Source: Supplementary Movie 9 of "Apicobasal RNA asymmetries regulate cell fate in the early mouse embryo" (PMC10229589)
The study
The authors image living mouse preimplantation embryos to follow where RNA sits inside cells, how it moves, and whether this relates to the fate of the cells.

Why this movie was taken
It is one of two films of embryos going from the 16- to the 32-cell stage, made to follow mother cells and their daughters in different types of division. The embryo is from wild-type FVB/N mice, with no drug or knockdown stated. Magenta is global RNA, labelled with a live RNA-selective dye (probably F22, injected); white is Membrane-GFP, marking cell membranes. The view is a single panel. White, orange and grey arrowheads, where shown, mark cells the authors follow. The bright magenta bodies at the embryo's edge are not identified in the text. Confocal time-lapse; the printed clock runs from 00:00 to 08:25 (read as h:min); the exact frame interval is not stated, and frames may repeat. Scale bar 10 µm.

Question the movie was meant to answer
How is RNA distributed between daughter cells when cells of the 16-cell embryo divide, and where do those daughters lie afterwards?

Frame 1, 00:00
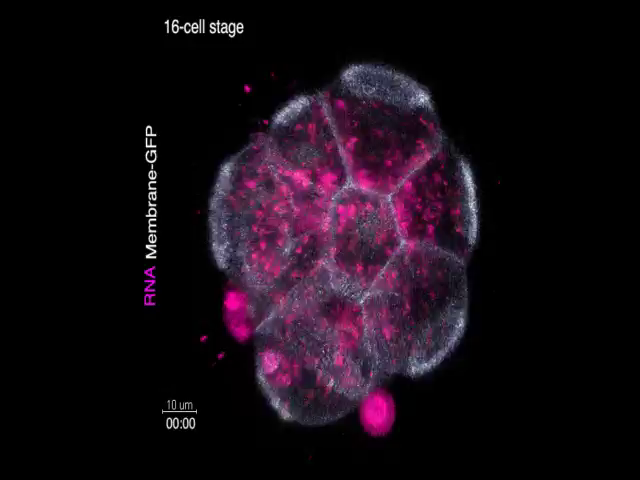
The embryo is at the 16-cell stage, when mouse blastomeres first separate into outer cells, which face the outside and carry an apical domain, and inner cells, enclosed by neighbours. In other work, outer cells mostly form trophectoderm and inner cells the inner cell mass. When an outer cell divides, its spindle angle and the later sorting of its daughters help decide whether both stay outside or one ends up inside. This movie asks whether RNA is shared equally in those divisions.

Here the cells adhere along broad, straight contacts, as expected after compaction. Membrane-GFP is strongest on the free surfaces of several outer cells, probably because apical microvilli pack extra membrane there. One central cell is bordered by neighbours all round, so it is inner in this plane. RNA lies in many cytoplasmic foci, and some outer cells already look polarised: the largest foci of the upper cell sit at its base, beside the inner cell, while the region under its cap is sparse. Other cells, especially at the lower end, overlap too much to judge.

No cleavage furrow is clear, so this is the pre-division baseline. The RNA-rich bodies outside are possibly polar bodies or fragments, not blastomeres.

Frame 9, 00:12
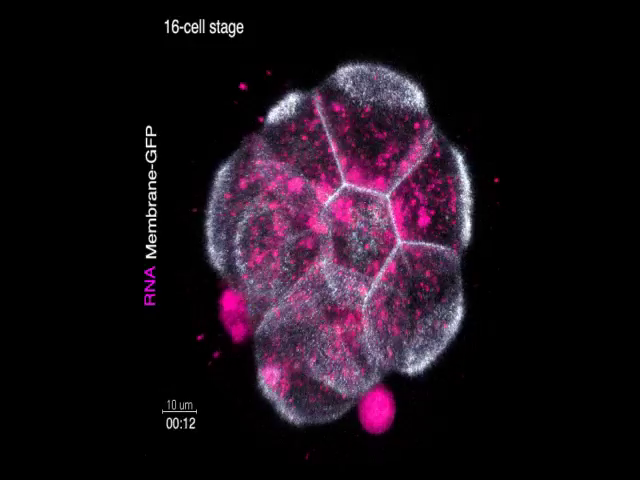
The outer cells are holding their RNA bias while they remain undivided. In the upper cell, large RNA accumulations still line the base against the inner cell, and small foci stay scattered higher up. The outer cell to its right also keeps a dense RNA band along its inner contact, so the bias is not unique to one cell. Many small foci have changed position over these 12 minutes while the basal pools persisted. Something therefore probably retains RNA there, such as tethering or repeated microtubule-based delivery. The nucleus may also crowd cytoplasm toward the base, and without a nuclear marker this cannot be excluded.

The inner cell, which lacks a free surface in this plane, also has one large RNA cluster near a contact, so clustering alone does not require an apical cap.

No furrow has formed and the neighbours are unchanged. The clearer outlines lower down could reflect slight rounding or a focal shift. If the basal pools last into mitosis, a division separating apex from base should give the inward daughter more RNA.

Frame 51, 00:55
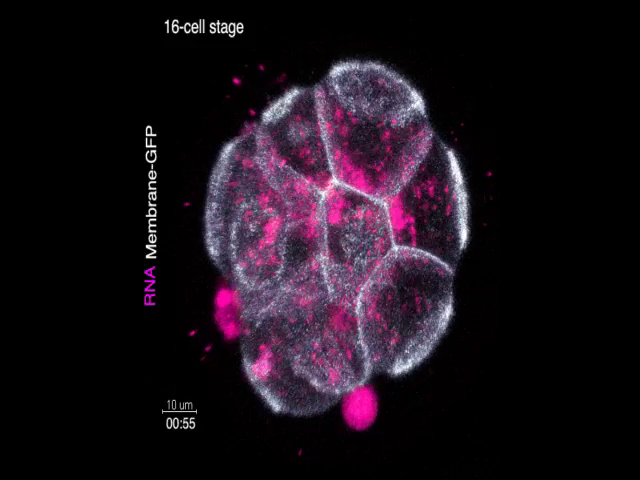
The outer cell to the right of the inner cell is becoming more strongly polarised. Its RNA, spread across much of the cytoplasm at 00:12, has a dense mass on the inner contact by 00:25, and by 00:55 the third of the cell nearest that contact holds about 59% of its RNA signal, up from about 45%. Much of the change is thinning of the apical foci, because the basal amount itself barely changes while RNA signal across the embryo dims by nearly a fifth. A net shift toward the base fits inward transport, probably along microtubules, with retention there, but selective loss of apical RNA or focal drift could contribute, since the caps of neighbouring cells also look different. The upper cell keeps its basal pool, with an RNA-poor area above that could be the nucleus, so crowding remains possible.

The lower-right outer cell behaves differently: its contacts now bulge toward its neighbours, and it has lost most of its bright foci, leaving sparse, dispersed RNA. Rising cortical tension before mitosis could round it this way, but no furrow or chromosome marker confirms that. At the lower end, a large RNA cluster persists near a free surface, so basal bias is not universal. Mothers may therefore enter division with quite different RNA layouts.

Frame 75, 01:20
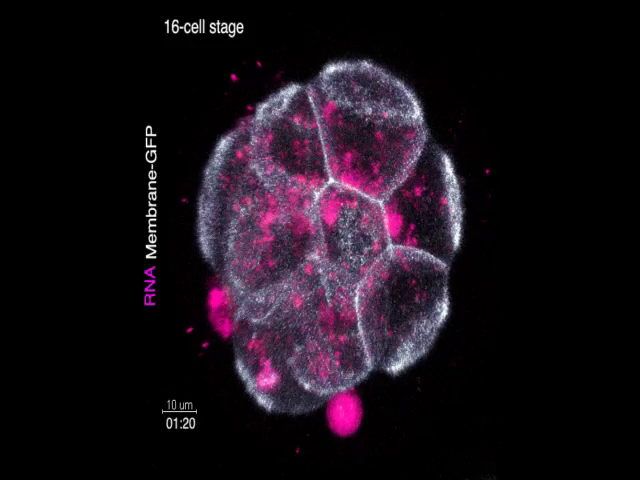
The basal RNA pools outlast another 25 minutes without any division, so they look like maintained structures, not passing clusters. The upper cell keeps its pool against the inner cell, although a new group of foci has gathered higher up beside its left neighbour, so its RNA is not all confined to the base. The cell to the right of the inner cell still holds a compact mass on its inner contact, but that mass has not grown. Accumulation there has probably levelled off, with retention balancing dispersal.

The lower-right cell remains bulging and RNA-poor without further rounding or a furrow, which weakens the suggestion of imminent mitosis; it may simply be under higher cortical tension.

At the lower end, the RNA cluster near the free surface has become more compact and overlaps Membrane-GFP. It may therefore sit among internal membranes such as endosomes, though overlap through depth is possible. A membrane loop beside the left cell is probably a fold or an overlapping contact, since no cell separates there.

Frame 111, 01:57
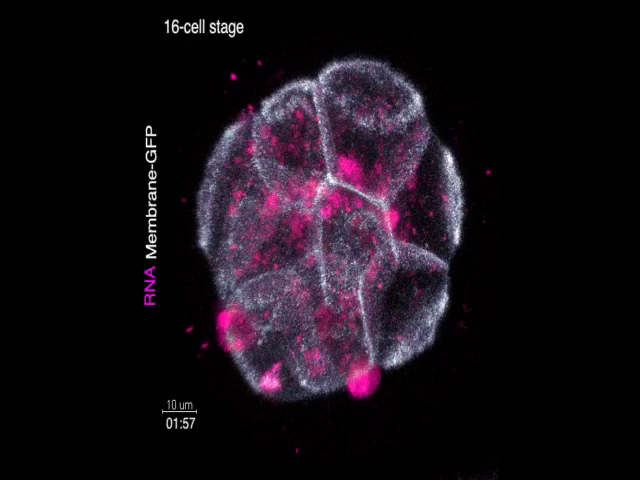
The outer cells are still in interphase layout, but their basal RNA is being reorganised rather than simply held. In the upper cell, the broad band along the base has condensed over about 20 minutes into one compact mass at the corner shared with the left neighbour and the inner cell, then stayed there. Foci probably cluster around a preferred site, perhaps where microtubules converge, although none are labelled. The cell to the right has instead lost much of its mass on the inner contact, so the levelling-off I suggested at 01:20 was not a stable state: RNA may be dispersing or leaving the focal plane.

In the inner cell, the large cluster has broken into several foci beneath the upper cell. At the lower end, the compact cluster near the free surface persists, now drawn into an inward-pointing taper.

No cell furrows. The outer bodies now overlap the embryo's margin and the upper cap looks broader, so a slight roll of the embryo probably explains some contact changes.

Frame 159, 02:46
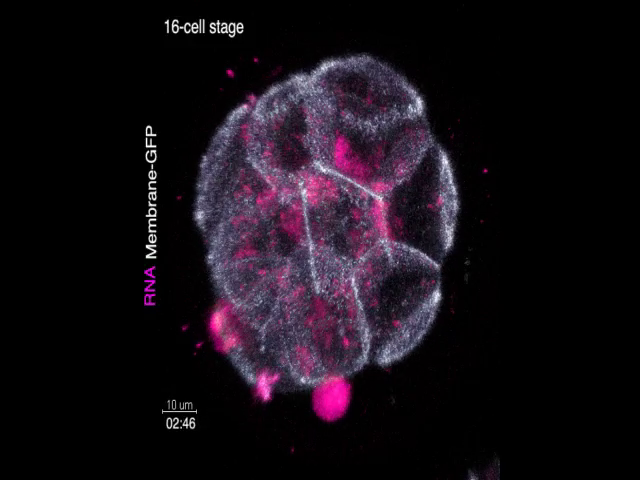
The outer cells remain undivided after another 49 minutes, and basal RNA is again being rearranged rather than lost. In the upper cell, the compact corner mass has spread into a wedge, most clearly from about 02:34, with a sharp edge against the RNA-poor centre. That edge suggests RNA packing around an obstacle, probably the nucleus, so crowding gains weight alongside transport, though no nuclear marker shows it.

An RNA band now lines the contact between the inner cell and its right neighbour. The loss I described there at 01:57 was therefore at least partly temporary or focal; the band straddles the membrane, so I cannot assign it to one cell.

The lower-right cell has a more domed contact with its neighbours, perhaps from tension, but no furrow. The RNA cluster at the lower end now projects beyond the cell surface, so it is probably an attached fragment rather than the intracellular cluster I proposed. The contact between the two upper cells has blurred, consistent with continued rolling.

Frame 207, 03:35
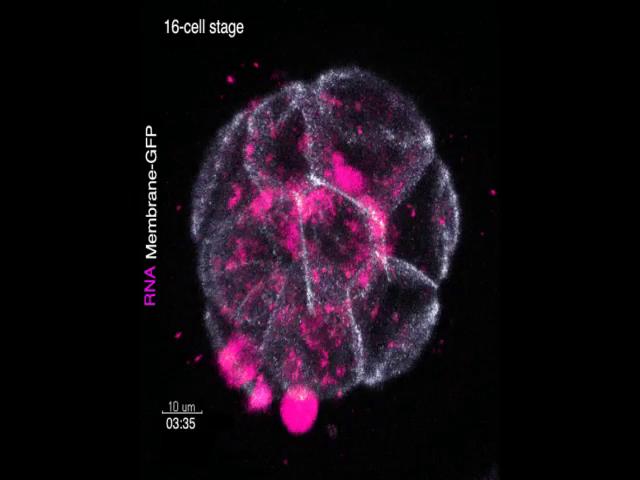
The upper cell is again gathering its basal RNA, while all the blastomeres I can follow remain undivided. Its wedge shortened from about 14 µm at 02:46 to about 9 µm at 03:23, and a dense mass now sits against the inner-cell contact, although a tail of signal along that contact returns at 03:29. The pool therefore changes shape repeatedly without leaving the base, which favours dynamic clustering around a retention site, whether RNA arrives by transport or by crowding from the nucleus.

The RNA band between the inner cell and its right neighbour has also persisted, making the loss at 01:57 more likely focal than real. The inner cell now shows foci around an RNA-poor centre, probably its nucleus, and its corner there has become curved. That could be early rounding, but a changed focal plane would look similar.

RNA signal jumps by about half in a single step between 03:29 and 03:35, including in the outside bodies, while Membrane-GFP falls slightly and the printed scale bar lengthens although the embryo keeps its apparent size. Changed imaging or display settings are therefore far more likely than RNA synthesis, and brightness cannot be compared across that step. The lower-right cell stays RNA-poor, with no furrow.

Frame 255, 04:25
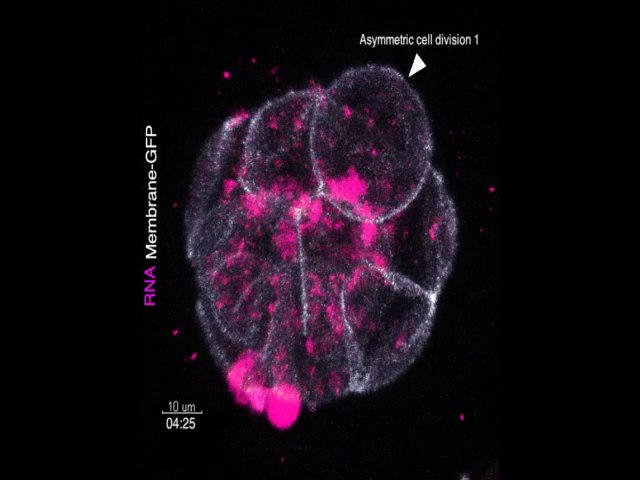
The upper outer cell is entering mitosis, and it carries its basal RNA pool into division. Its lower border begins to bow inward by about 04:06, then between 04:12 and 04:25 the whole cell swells into a smooth ovoid that protrudes from the embryo and indents the inner cell. Cortical actomyosin tension and raised internal pressure probably drive this rounding. The RNA-poor central area has filled with diffuse signal and small foci, as expected if the nuclear envelope has broken down. The large RNA mass still stays near the base, so an intact nucleus crowding it there no longer looks sufficient; anchoring or slow diffusion is more likely.

The cell is longer from apex to base, which would suit a spindle on that axis and the authors' label of asymmetric division. No furrow is visible yet, so RNA inheritance remains untested.

The left neighbour is also rounder, perhaps preparing to divide. The inner cell's curved corner has not persisted, weakening my suggestion of early rounding there.

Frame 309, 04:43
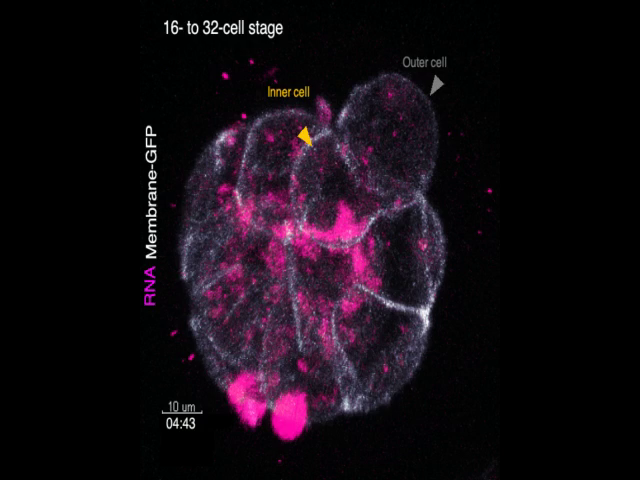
The upper outer cell has completed the division predicted at 04:25, and its basal RNA goes almost entirely to the inward daughter in this plane. The mother stayed a smooth ovoid with the pool fixed at its base until 04:37, then cleaved between that time point and 04:43. Such speed fits an actomyosin ring constricting after anaphase. Retention through rounding and cleavage means position set before mitosis is inherited, supporting the prediction at 00:12.

The outer daughter keeps most of the mother's free surface and only sparse foci, while the inner daughter has RNA spread along its base with a peak pointing into the cytoplasm. The new boundary is oblique, so the spindle was probably tilted rather than strictly apex-to-base as I suggested.

The inner daughter still reaches close to the surface at the cleft beside the left neighbour, so its internalisation may be incomplete. That neighbour remains undivided.

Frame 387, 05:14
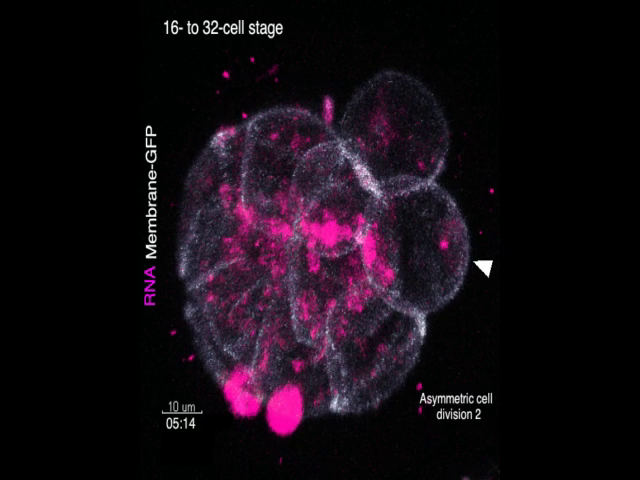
A second outer cell, the one to the right of the inner cell, is rounding for mitosis and carrying its RNA pool at the base, as the upper mother did. It has bulged outward by 04:56, then loses its corners between 05:02 and 05:14 to become nearly spherical, as expected of rising cortical tension. Its inner membrane now lies on the far side of most of the RNA band, so most of this pool belongs to the rounding cell, resolving the doubt at 02:46. One focus sits toward the apex, so the bias is strong but incomplete. The RNA-poor centre narrows to a band across the apex–base axis; this might be a spindle or chromosome region, but no marker shows it. No furrow has formed.

In the first division's inner daughter, RNA gathers from the basal layer into a rounder cluster. Its tip at the cleft now lies lower, so it is probably internalising as the left neighbour and outer daughter close over it. The outer daughter rounds further and stays RNA-poor, with strong Membrane-GFP where it meets the inner daughter, perhaps new or folded contact membrane.

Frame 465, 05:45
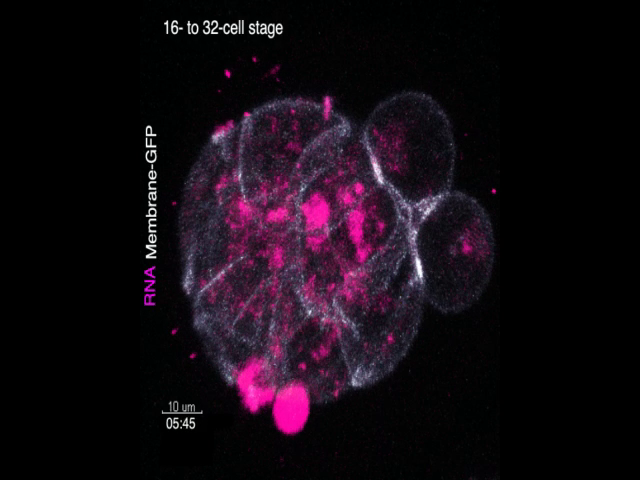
The second outer cell has divided across its apex–base axis, and nearly all of its basal RNA went to the inward daughter in this plane. The mother was still a single rounded cell at 05:27. By 05:33 a new boundary separated an outer daughter holding one main focus from an inner daughter holding the dense band. The RNA-poor strip noted at 05:14 lay near this boundary, so it was probably the chromosome or spindle midzone. Two of two divisions now show the same inheritance, supporting basal retention as the source of the bias.

The daughters then sort quickly. The outer one rounds and is pushed outward, while its neighbours above and below converge beneath it and Membrane-GFP brightens along those contacts. This probably seals the inner daughter inside, helped by adhesion and tension differences. Its foci spread around an RNA-poor area, perhaps a re-forming nucleus.

The first division's inner daughter again seems to reach the surface as the cells above it part, so I overstated its internalisation at 05:14.

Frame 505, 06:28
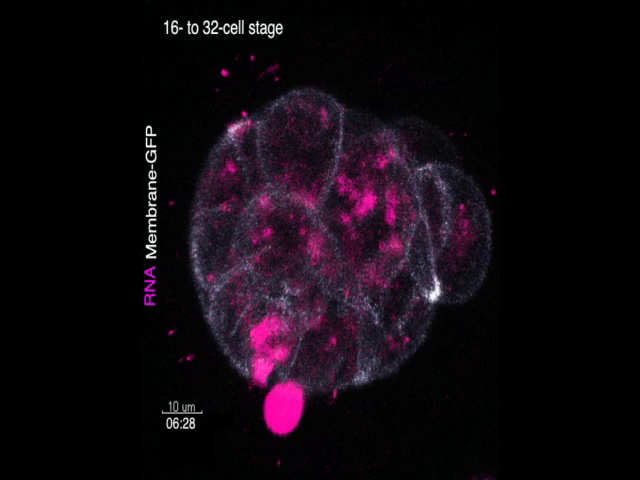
The second outer daughter is settling back onto the embryo after mitosis. At 05:45 it was nearly spherical and held by a short contact; from about 05:57 that contact lengthens, and by 06:28 the cell is flatter and joined along most of its inner side. Falling cortical tension and renewed cadherin adhesion probably drive this, as in compaction. Its outward displacement was therefore largely temporary. The first outer daughter fades out of the view, so its fate cannot be judged.

The two inner daughters each keep their own dense RNA pool, as a compact mass in the first and a narrower band in the second. Both dim only gradually and become more irregular from about 06:22. The asymmetry thus outlasts cytokinesis by at least 40 minutes in the second pair, and by more than an hour and a half in the first. At 06:28 RNA signal drops abruptly across the whole embryo and overlapping outlines vanish, so I cannot read the looser look there as redistribution in these cells alone.

Between 06:16 and 06:28, the left neighbour bulges into a smooth oval above a newly outlined round cell. That could be mitotic rounding, but other contacts and the outer bodies shift too, suggesting the embryo rolled or the depth in view changed. I cannot call a third division.

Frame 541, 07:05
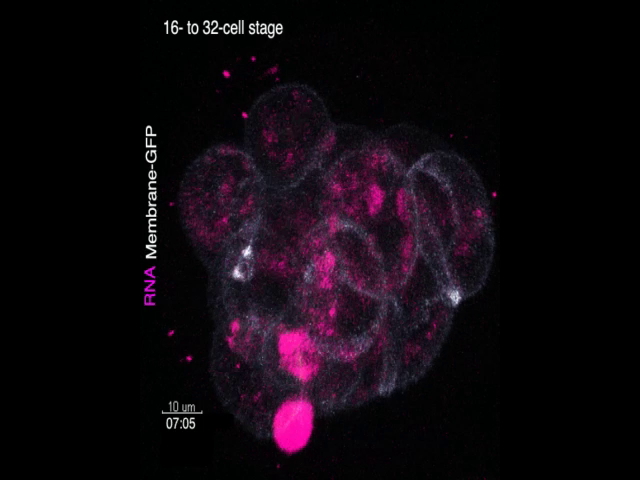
The left neighbour divides across its apex–base axis, so the swelling I left open at 06:28 was very probably mitotic rounding. It pushes outward through 06:47, is elongated and narrowed at its side by 06:53 with its base reaching into the embryo, and by 06:59 a new boundary closes beneath a rounded outer cell. That fits a fast actomyosin cleavage, though the inner partner is poorly outlined. This outer cell keeps many foci while the region beneath holds mostly diffuse RNA, so the strong inward bias of the first two divisions may not be universal.

The far-left outer cell also rounds and lifts off its neighbours, with RNA dispersed throughout, probably entering or just leaving mitosis. At its lower end a Membrane-GFP outline closes into a loop about 15 µm long at 06:59, then shrinks and brightens to a small knot by 07:05. This is probably a contact contracting as the cell rounds, or a cleavage boundary seen obliquely. Raised cortical tension in these cells probably explains the lobed, less compacted outline.

The first inner daughter still holds the most compact RNA mass, which stays in one piece through this interval, while the second inner daughter's narrower, dimmer band lies beside the right outer cell. An RNA-poor area next to them is probably a nucleus. Enrichment in the first therefore persists more than two hours after its division.

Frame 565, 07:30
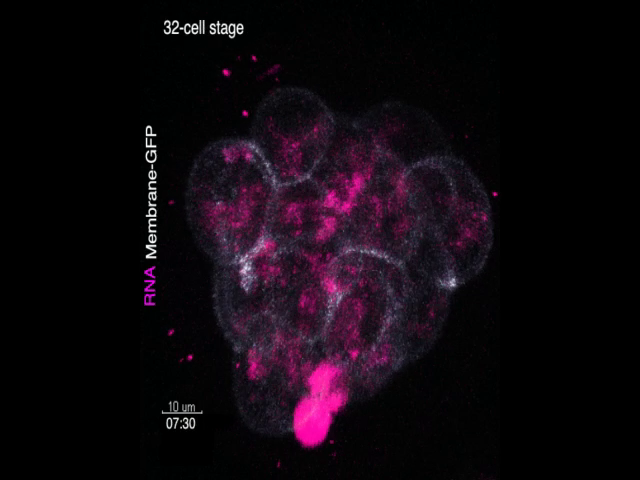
The authors now call the embryo 32-cell, and its newest outer cells are leaving mitosis and re-establishing contacts. The top outer cell and the far-left cell stay round on their free sides, but they now press together along a contact where Membrane-GFP brightens from about 07:18, probably through renewed cadherin adhesion. The small membrane loop beneath the far-left cell flattens into that cell's lower contact, favouring contracted or folded membrane over an abscission remnant.

In the top cell, the scattered foci lie on the inward side by 07:24, leaving its cap sparse. Most of that change comes in one step between 07:18 and 07:24, when contacts and outside bodies also shift abruptly and the embryo probably rolled. Basal bias may therefore be rebuilt after division as well as inherited, but a turned cell, or a nucleus re-forming under the cap, would look the same. The far-left cell keeps a cluster near its outer surface.

The cell beneath them is now better outlined and contains foci, supporting the third division; its diffuse RNA at 07:05 may have been partly a plane effect.

The first inner daughter's compact mass has lengthened into an oblique band without a clear RNA-poor centre, while the second's band beside the right outer cell grows faint. The same roll spans this change, so I cannot call it redistribution.

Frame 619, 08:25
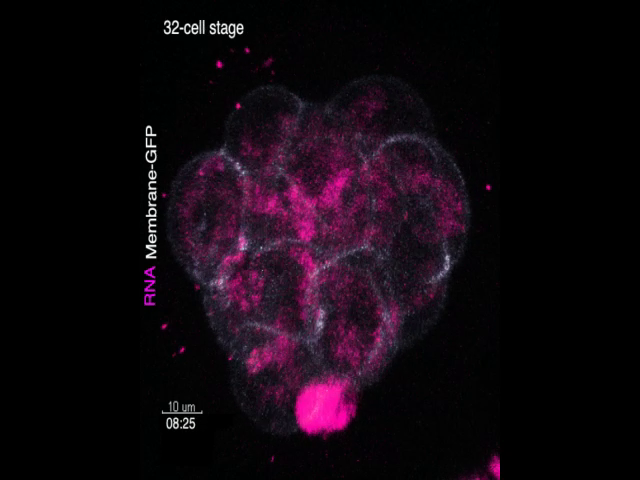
The young 32-cell embryo is compacting again, with no new division in this view. The top, far-left and right outer cells flatten gradually: free caps become shallower, clefts fill, and the top cell's rounded inner border gives way to a broader contact. Falling cortical tension and cadherin adhesion probably drive this. The Membrane-GFP loop beneath the far-left cell shrinks into its contact by about 08:07, supporting folded membrane.

RNA stays concentrated inside. The mass followed from the first inner daughter stays central and merges visually with its neighbours' pools into a Y-shape by 08:13, probably where several cells' RNA-rich sides meet. Enrichment thus lasts over three and a half hours after that division, although rolling makes exact lineage uncertain.

The lower-left outer cell carries an RNA band on its inner contact, with another cluster across an RNA-poor, probably nuclear, centre. Signal already lay at that contact before the cell's outline became clear at about 07:48, so this is a bias held rather than one seen forming. The far-left cell's outer cluster disperses, while the right outer cell shows widespread RNA near its free surface. RNA signal also rises by about a third across the embryo from 07:30, probably partly because more RNA-rich cytoplasm comes into view. Outer cells therefore need not remain RNA-poor, and basal bias is not universal.

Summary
Outer cells of the 16-cell embryo kept much of their RNA at the base, against inner cells, while the apical side stayed sparse. This bias varied between cells. From 00:00 to 03:35 the upper cell's pool spread and condensed without leaving the base, so it was probably dynamically retained, by transport, anchoring or crowding around the nucleus. By 04:25 this mother had rounded for mitosis with its pool still basal, and by 04:43 it had cleaved obliquely. The outer cell to the right of the inner cell rounded by 05:14 and divided by 05:33. In both, the inward daughter received most of the RNA visible in this view; in the first it held about four-fifths of the RNA signal and nearly all of the dense pool. The second outer daughter was pushed outward, then reattached by 06:28, probably as tension fell and adhesion returned. The left neighbour very probably divided between 06:53 and 06:59. By 08:25 the young 32-cell embryo was compacting again, with RNA concentrated centrally but also present in several outer cells.

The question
The movie answers this partly. In two outer-cell divisions RNA was shared unequally, favouring the inward daughter: 04:25–04:43 shows the first and 05:14–05:45 the second. The first inner daughter's compact mass can be followed past 07:05, more than two hours after division, while the second's band grows fainter beside the right outer cell. The second inner daughter became enclosed by its neighbours, and its sister stayed outside through 06:28. The first inner daughter's enclosure is uncertain because it repeatedly seemed to reach the surface, and its sister left the view. The third division left many foci in its outer daughter, so the bias may not be universal. No clear symmetric division occurs here; in the companion film of one, both outer daughters keep RNA. Overlapping depths, embryo rolling and a jump in RNA brightness at 03:35 prevent measurement of total RNA and secure lineage at 08:25. Later fate is not shown, and in other embryos division angle at this stage predicted fate poorly (PMC4034423).

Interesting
First, the basal pool survived mitotic rounding, when the nuclear envelope had probably broken down. Nuclear crowding alone may therefore not hold it, and an anchor or slow diffusion could. I am moderately confident. A chromatin marker, photobleaching of the pool, and acute microtubule or actin disruption would separate these.

Second, the upper cell's pool condensed by 01:57, spread by 02:46 and shortened again by 03:23. This could reflect cycles of clustering around a microtubule-organising site or an organelle. My confidence is low, because focus drifts and the outline lengthens again at 03:29. Fast volumetric imaging with microtubule, endoplasmic reticulum and mitochondrial markers would test it.

Third, the top outer cell's foci lay on its inward side by 07:24, and the lower-left outer cell carried an RNA band on its inner contact. Outer cells may rebuild basal bias each cycle, so inheritance would be only one source. My confidence is low because the first change coincides with a roll and the band was not seen forming. Three-dimensional lineage tracking with an apical marker, with and without aPKC inhibition, would test it.

